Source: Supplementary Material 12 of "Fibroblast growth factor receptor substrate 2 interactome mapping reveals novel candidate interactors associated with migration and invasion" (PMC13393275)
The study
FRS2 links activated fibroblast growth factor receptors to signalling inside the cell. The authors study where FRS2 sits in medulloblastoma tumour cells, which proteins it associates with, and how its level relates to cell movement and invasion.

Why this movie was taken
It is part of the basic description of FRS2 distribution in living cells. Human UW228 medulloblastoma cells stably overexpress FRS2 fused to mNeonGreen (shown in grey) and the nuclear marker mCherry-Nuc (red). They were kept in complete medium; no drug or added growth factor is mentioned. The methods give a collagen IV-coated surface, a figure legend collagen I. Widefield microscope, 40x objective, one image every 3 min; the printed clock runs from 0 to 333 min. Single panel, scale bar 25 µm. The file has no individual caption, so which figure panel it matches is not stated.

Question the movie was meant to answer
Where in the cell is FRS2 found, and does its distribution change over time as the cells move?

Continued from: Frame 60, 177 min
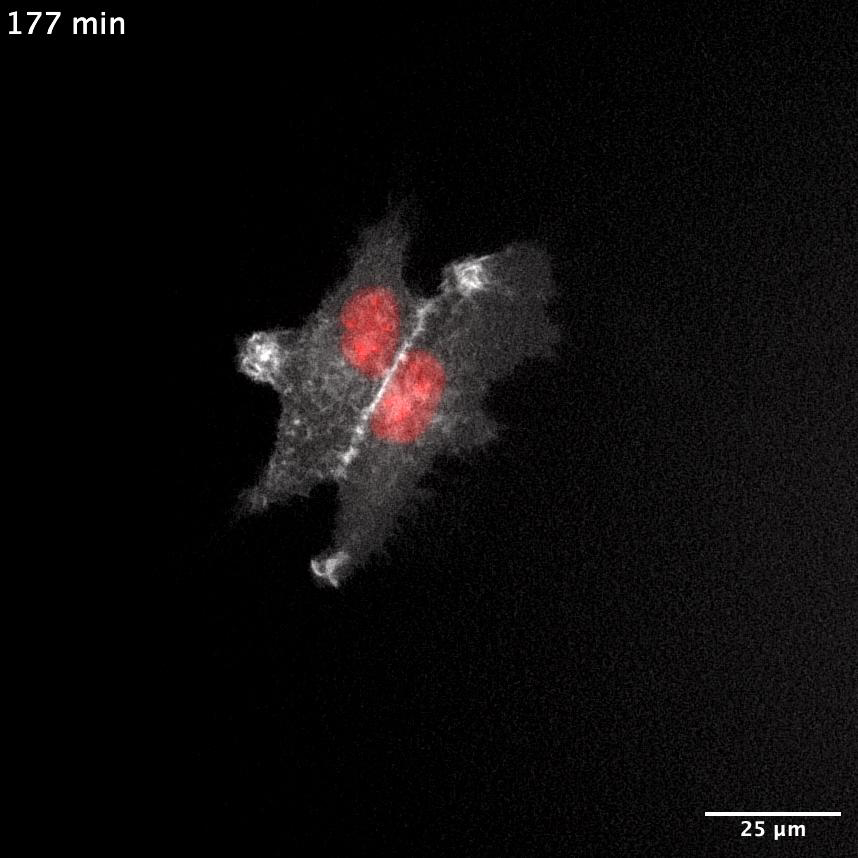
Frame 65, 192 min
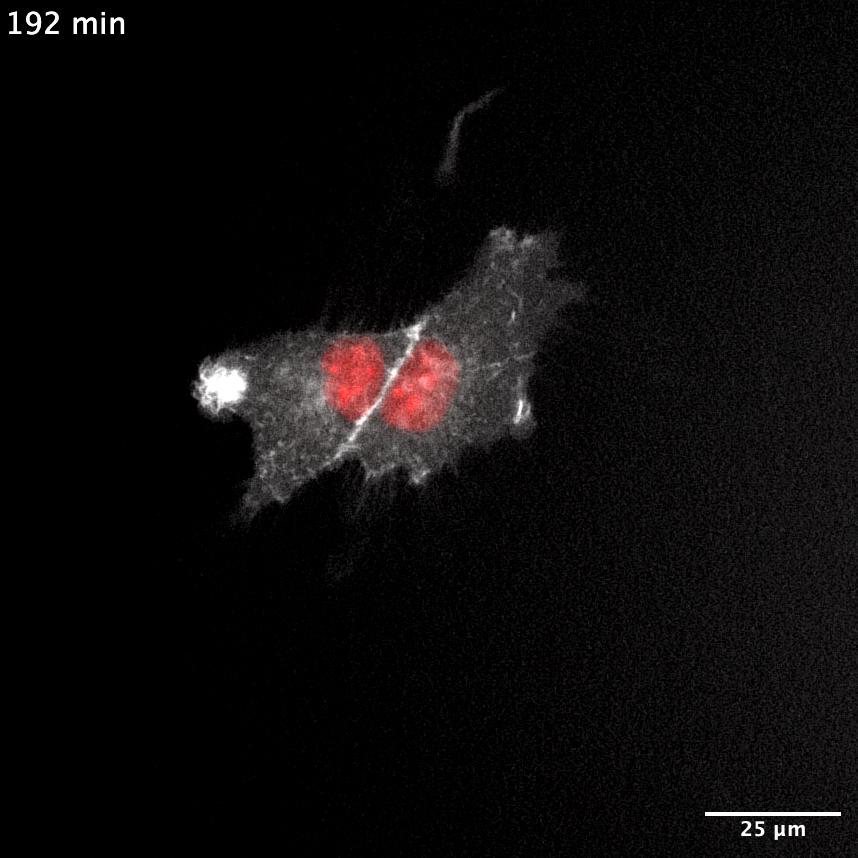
The pair swaps its axis: both cells give up an arm that pulled along the junction and now protrude mainly away from it. The spindle cell's bare former front collapses by over 20 µm, mostly by 183 min, leaving retraction fibres. Its FRS2-rich flank knob advances about 8 µm and becomes compact and very bright, while the nucleus moves roughly 9 µm and rounds up. That knob is now the likely front.

The spread cell's lower arm loses its ruffle by 189 min, then snaps back about 20 µm by 192 min, probably by adhesion release and actomyosin recoil. On its outer flank, a ruffle becomes a knob by 186 min but soon fades; its other end keeps protruding.

The FRS2 line shortens to about 28 µm and smooths, so the earlier beads may have been slack membrane folds. It survives both retractions, favouring real adhesion.

A curved, FRS2-positive body without a visible nucleus approaches at roughly 3 µm/min; it could be a crawling cell fragment or drifting membrane.

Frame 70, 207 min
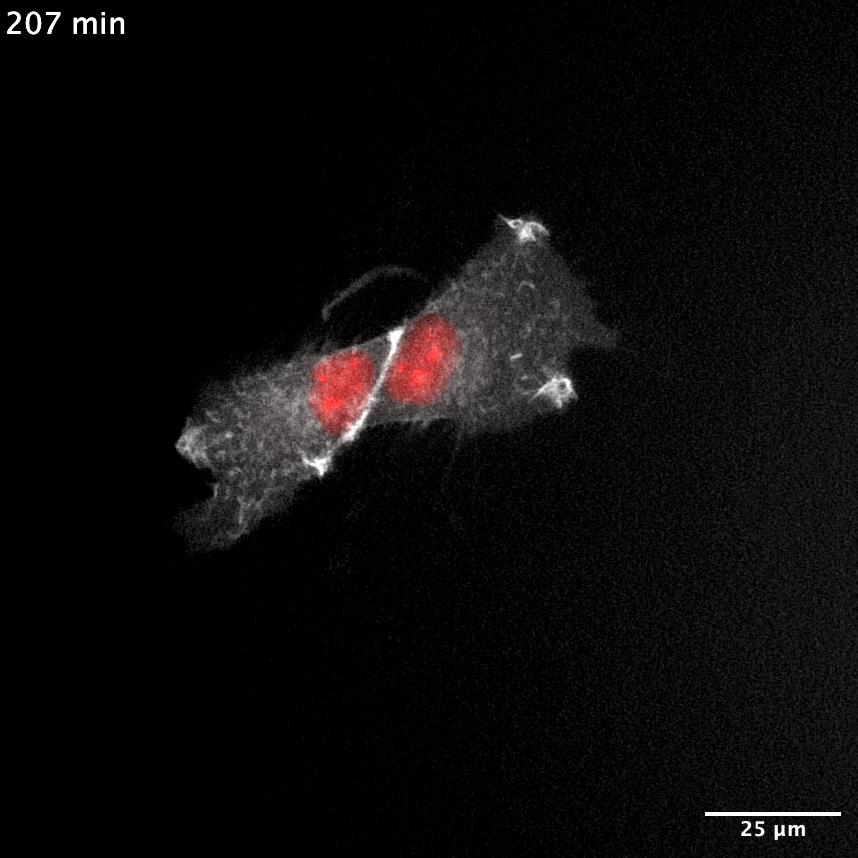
The two cells now pull in opposite directions, away from their shared junction, stretching the pair from about 75–80 to 90 µm. The spindle cell's bright knob breaks into dimmer folds by 198 min, yet that end moves outward and a second, largely dim lobe grows beside it by about 10 µm. The spread cell pushes a flat, FRS2-dim lamella outward between two ruffling corners. Protrusion therefore does not need bright FRS2; folding still explains much of the signal.

The spread cell pulls its contact-side margin in by roughly 10 µm, mostly by 201 min, leaving fibres and a smooth edge, probably an actomyosin cable. The waist narrows, the junction line shortens from about 29 to 21 µm, and the nuclei separate from roughly 13 to 16 µm. The line stays unbroken and brightens as it shortens, so its total FRS2 signal is almost unchanged: junctional membrane is probably being gathered into a shorter, perhaps taller wall rather than lost by peeling. An FRS2-rich ruffle forms just beyond one end of the line by 207 min.

The non-nucleated body reaches the spread cell's margin and bends into an arch, without a clear response.

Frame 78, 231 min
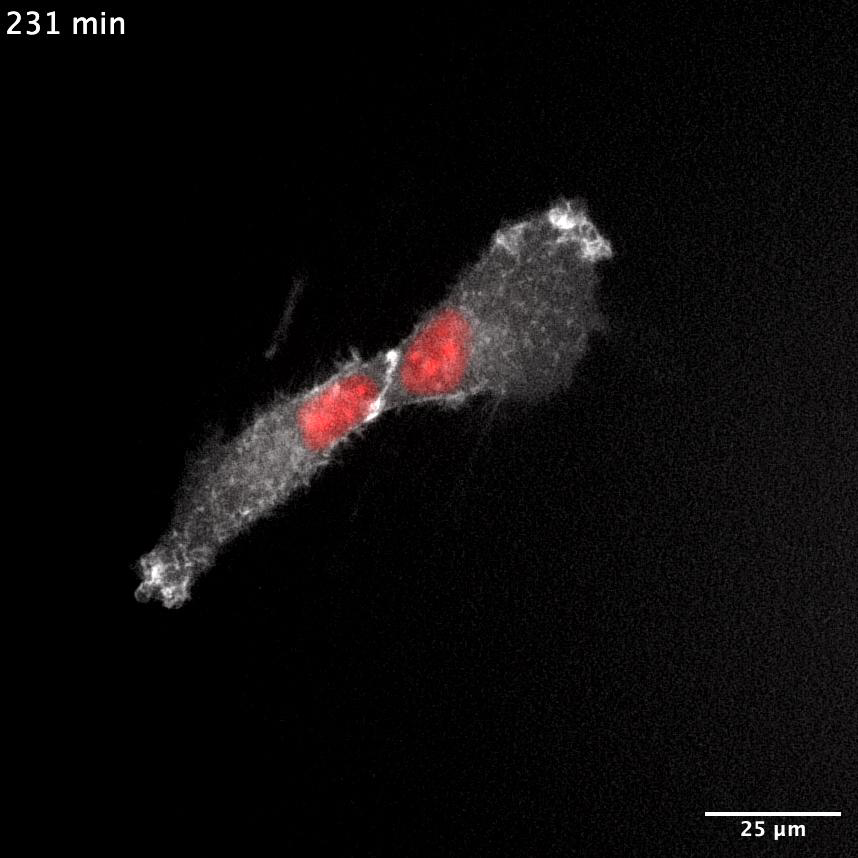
The two cells each settle on one front and haul against their junction in nearly opposite directions, so the pair stretches from about 90 to 108 µm. The spindle cell commits to its once-dim lobe: FRS2-rich folds appear there from 210 min, the rival knob fades after 222 min, and ring-like ruffles gather into a bright cap about 12 µm farther out. Its body narrows, bristling with probable retraction fibres, and its nucleus elongates along the pulling axis.

The spread cell loses its lower-corner ruffle by 216 min and concentrates folds at the other corner, which advances.

The FRS2 line shortens from about 21 to 12 µm and becomes kinked, with bright ends, while the nuclei separate from 16 to 21 µm. Contact is probably peeling from its edges as the waist contracts, though adhesion still holds. The ruffle beside it was gone by 210 min.

The non-nucleated body bends, touches the pair and leaves without attaching, so crawling fragment or drifting membrane remains unresolved.

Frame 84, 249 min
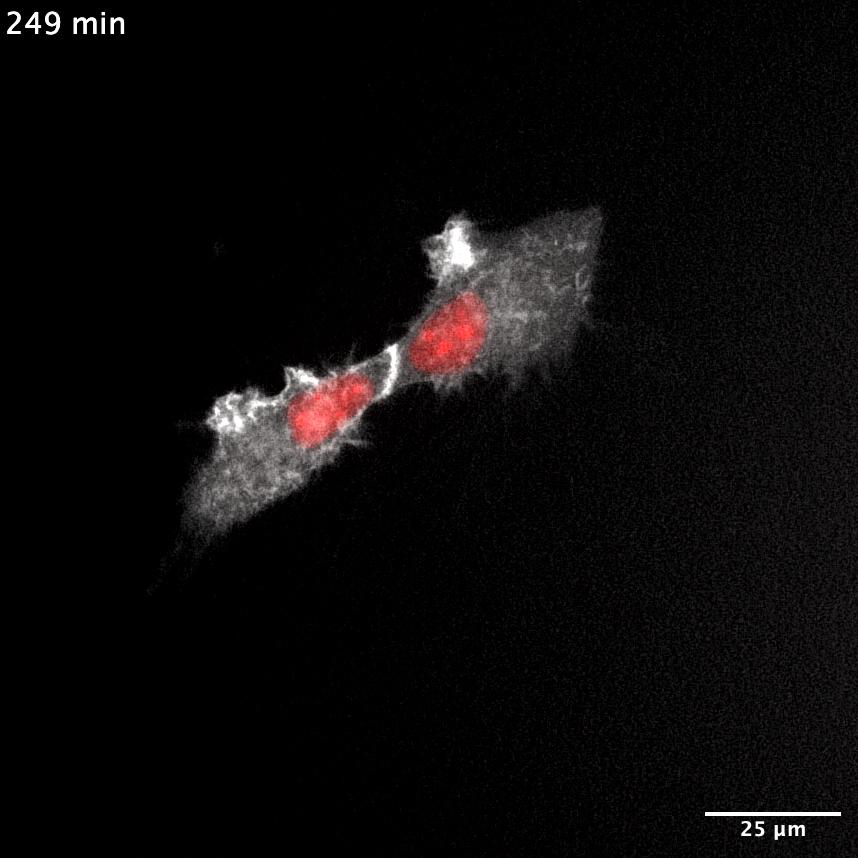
The two cells abandon the opposing fronts that were stretching them and start new ones on the same flank of the pair, roughly across the pulling axis, so my claim that each had settled on one front was premature. In the spindle cell, the FRS2-rich cap fades by 240 min as a spike rises on the flank. The spike becomes a ring-folded knob by 243 min, then a ruffle band reaching the nucleus, while the old tip draws back about 15 µm, leaving fibres. The spread cell does the same: a ruffle appears near the contact at 237 min and becomes a very bright knob, while its outer corner goes dim by 249 min. Shared mechanical cues or chance could explain the match.

The pair shortens to roughly 98 µm, yet the nuclei separate from 21 to 26 µm. The FRS2 junction shrinks to about 9 µm but becomes a smooth, bright arc, perhaps bowed by unequal tension.

The non-nucleated body lingers beside the spindle's new ruffle, then is gone by 246 min; a causal link is unproven.

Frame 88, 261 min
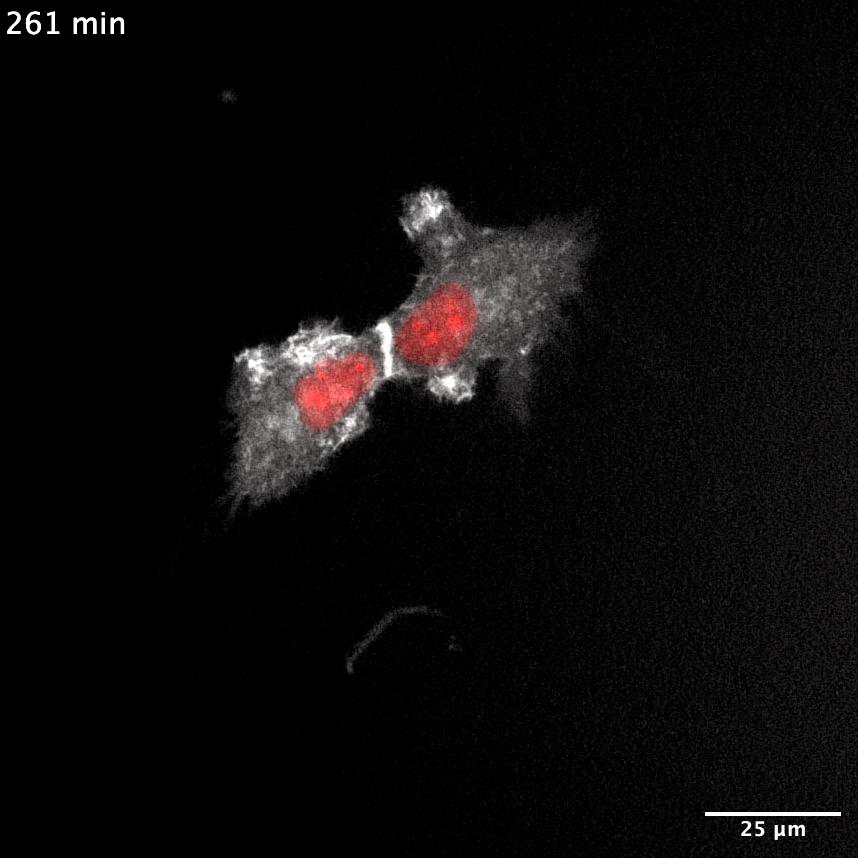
The two cells release the tension along their shared axis and raise new protrusions on both flanks. The pair shortens from about 98 to 85 µm and the nuclei close from 26 to roughly 22 µm. The spindle cell's old tip draws in about 10 µm as its ruffles gather beside the nucleus. From 255 min, FRS2-rich folds also rise on its opposite flank.

The spread cell pushes its bright knob out by about 8 µm on a dim stalk, then the knob fades by 261 min. A second knob emerges across the nucleus from 258 min beside a flat, FRS2-dim process. Lower tension may allow several Rac sites to compete.

The FRS2 junction stays near 10 µm and straightens by 255 min, so peeling has paused. Its width holds at about 1.7 µm and it remains about as bright as at 249 min. More balanced pull could straighten it, without any new FRS2 having to arrive.

The non-nucleated body probably was not lost: a similar arc appears beyond the spindle cell at 252 min and moves away at roughly 3–4 µm/min, nearly unchanged in shape, fitting drift or steady gliding.

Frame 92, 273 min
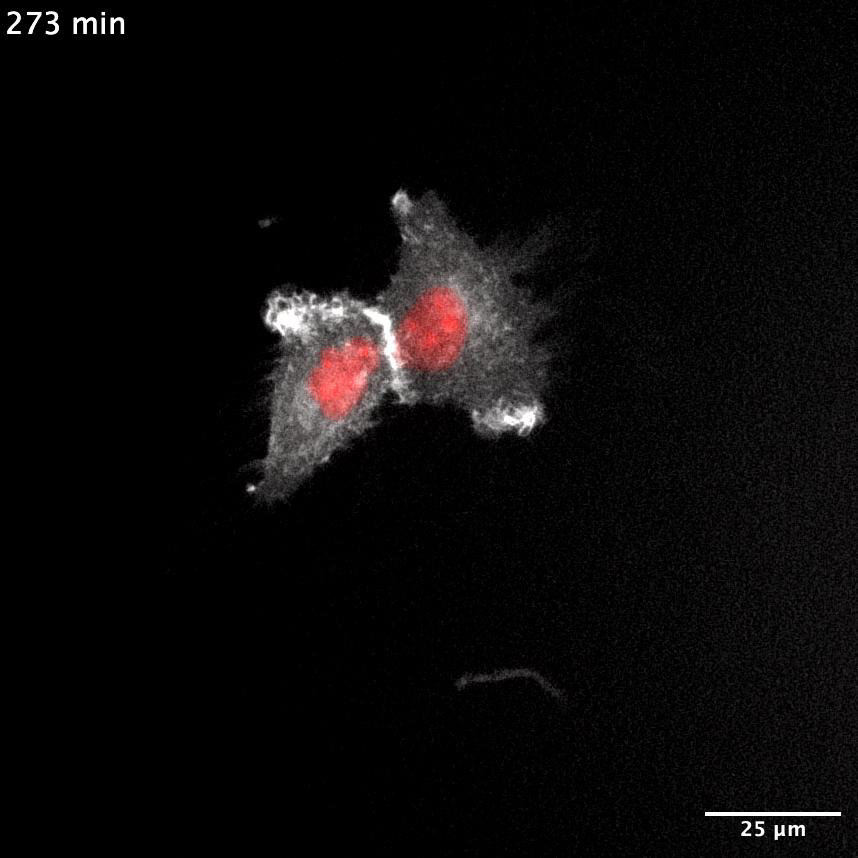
The pair re-zips its junction as the pull on it eases, so the peeling seen until about 249 min has reversed. The FRS2 line lengthens steadily from about 10 to 18 µm, becoming bent and uneven, while the nuclei close from 22 to 19 µm. Its free-flank end now runs into the spindle cell's ruffle band, which may push new membrane against the neighbour, but also makes the exact junction length uncertain.

Both cells drop weaker protrusions. The spindle cell's opposite-flank knob peaks at 264 min and fades; its other ruffles merge into one ring-folded front as its outer margin draws in. The spread cell retracts its far corner by over 10 µm, leaving fibres, and loses its contact-side knob. Its flat, FRS2-dim process gains bright ruffles from 267 min, so FRS2 brightened after that protrusion had formed.

The non-nucleated body rotates and flexes at roughly 2 µm/min, so my "nearly unchanged" shape no longer holds; fragment or debris remains unresolved.

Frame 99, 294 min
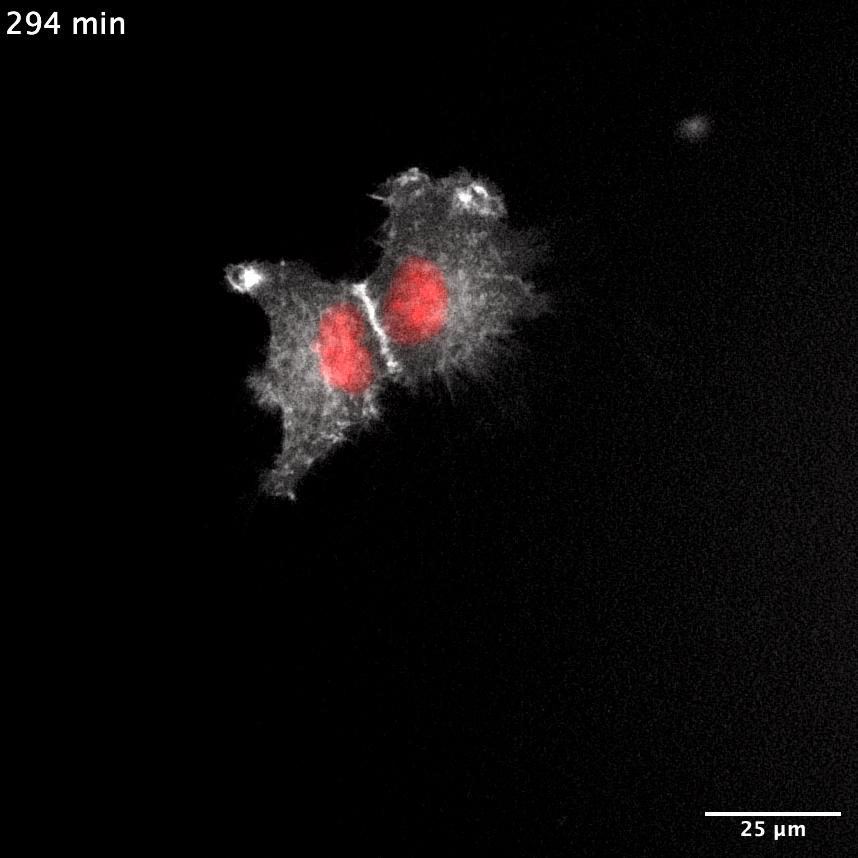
The two cells now advance together, with both fronts on the flank already carrying the spindle cell's ruffles. Both nuclei move about 5–6 µm that way, and the junction travels with them. The spread cell drops its opposite-flank ruffles by 288 min and draws that corner in by roughly 10 µm, leaving fibres. Meanwhile its small knob on the shared flank grows from 276 min and spreads into a broad front with two FRS2-rich clusters, consistent with a switch in the dominant Rac site.

The spindle cell's band splits into two knobs by 279 min. The one beside the contact disappears by 288 min; the outer one advances about 10 µm and condenses. This again fits local suppression of ruffling at contacts.

The FRS2 line straightens and thins but stays near 17 µm, so its earlier unevenness was probably partly ruffle. The spindle's nucleus turns parallel to it and the nuclei close to 16 µm, suggesting less stretch.

The thin body leaves; a rounded one arrives and blurs, so probably floats.

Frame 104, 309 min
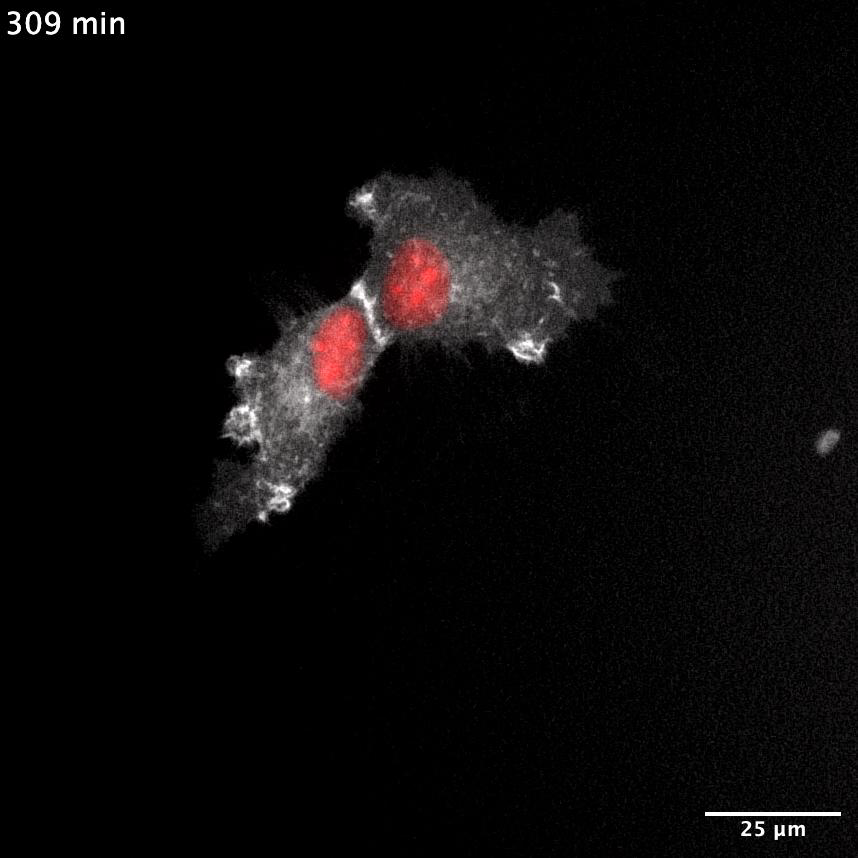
The two cells end their joint advance and pull apart along the axis across their junction, so the shared direction was another brief phase. The spindle cell's shared-flank knob fades by 300 min and that corner collapses, leaving fibres by 306 min. From 297 min, FRS2-rich ruffles rise on its outer margin and opposite flank, and its far tip extends about 17 µm. The spread cell's two front clusters brighten, then mostly fade after 303 min, while its far side pushes out about 13 µm.

Both leading lamellae are flat and FRS2-dim; in the spread cell, bright folds appear beside its lamella only from 306 min. This again suggests that FRS2 brightness reports folding more than extension.

The pair lengthens from roughly 70 to 92 µm, the nuclei separate from 16 to 19 µm, and the junction shortens from 17 to 12 µm, repeating the earlier stretch-and-peel pattern. Its shared-flank end widens, perhaps as peeling membranes splay.

The rounded body sweeps past and tumbles, supporting floating.

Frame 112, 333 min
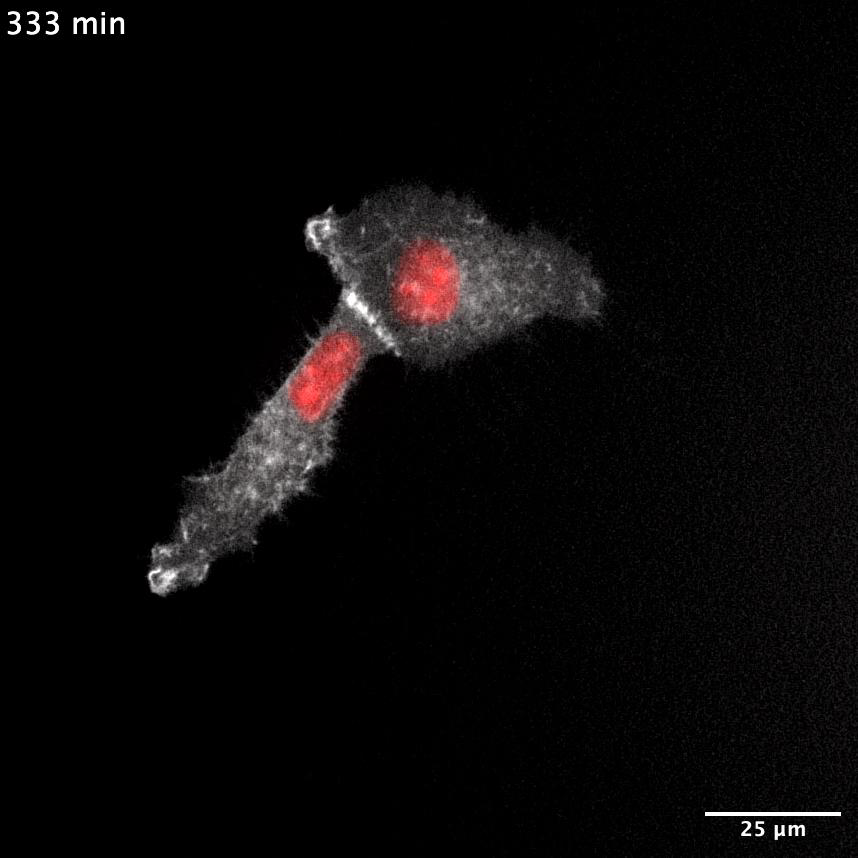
The spindle cell now commits to a single front on its outer tip and pulls against the junction, while the spread cell mostly anchors. Its side knobs vanish by 318 min, folds encircle the formerly dim tip by 321 min, and an FRS2-bright cap forms by 330 min as the tip gains about 12 µm. Its body narrows, and its nucleus elongates and moves about 5 µm outward, consistent with tension along its axis. The spread cell's far lamella loses its folds and tapers; only its knob near the contact persists.

The nuclei separate from 19 to 26 µm, yet the FRS2 line, patchy around 318–321 min, becomes straight and lengthens from about 12 to 15 µm. Stretching therefore need not peel the contact, as I had suggested; adhesion may be reinforced under load.

Over the movie, FRS2 marks ruffles for minutes and the junction for about four hours. Without a membrane marker, recruitment cannot be separated from folded or doubled membrane.

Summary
FRS2, an adaptor known to link FGF receptors to MAPK and PI3K signalling, outlines the surface of two crawling medulloblastoma cells and is brightest where their membrane ruffles. From 0 to 21 min the separate cells converge and appear to touch. Through 84 min they repeatedly switch protrusion sites, the spindle cell even trying its rear and flank, probably because sites compete for Rac or actin. By 87–93 min FRS2 forms a continuous line between them, which lengthens to about 35 µm by 123 min and holds until 177 min, fitting a zipped adhesive junction. Ruffles then lie mostly on free edges. Between 192 and 249 min the cells pull apart and the line shortens to about 10 µm, brightening without breaking. It re-lengthens by 273 min as tension eases, and the cells briefly advance together until 294 min. They then stretch again; by 333 min the spindle cell has one ruffled front and the junction still holds at about 15 µm.

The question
The movie answers this partly. FRS2 lies at the cell surface, with dimmer signal across the cell body and spots that may be vesicles. It is brightest in ruffles and folded knobs (0, 69, 333 min) and at the cell–cell contact (177, 261, 333 min). Its distribution clearly changes: bright patches follow ruffles within minutes, while the contact line lasts about four hours. FRS2 brightness is not a reliable mark of the leading edge, because flat lamellae advance while dim (207, 309 min). Without a general membrane marker, widefield imaging cannot separate recruitment from folded or doubled membrane. Overexpression and only two cells limit generality, although companion recordings show a similar line between another touching pair and between daughter cells after division. Phosphorylation is not reported.

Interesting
First, FRS2 marks a lasting junction that is brighter per unit length when short than when long. Its total signal stays nearly constant while it shortens from about 35 to 21 µm (177–207 min), then nearly halves by 231 min. Early shortening therefore looks like gathering of existing membrane, later shortening like real loss of contact. By 249–261 min each micrometre carries about twice the signal of 177 min, at similar width. A taller or folded wall, or FRS2 concentrating near cadherins or receptors, could explain this. I am confident of the line but unsure of enrichment. A membrane-dye ratio, confocal sections, cadherin staining and photobleaching would test this.

Second, the junction shortened under stretch until 249 min, yet lengthened slightly during stretch at 309–333 min. Adhesion may reinforce under load, or contact geometry may have changed. Confidence is low; traction imaging, laser cutting and myosin inhibition could help.

Third, ruffles mostly avoid the mature contact while fronts switch within tens of minutes, suggesting local contact inhibition without separation. In neural crest cells, N-cadherin contacts similarly lower Rac1 activity at the contact and raise it at the free edge [PMC2913244]. Confidence is moderate, as early ruffles did meet at 63 min. Rac biosensors, comparison with isolated cells, and FRS2 depletion would show whether contact steers protrusion and whether FRS2 matters.

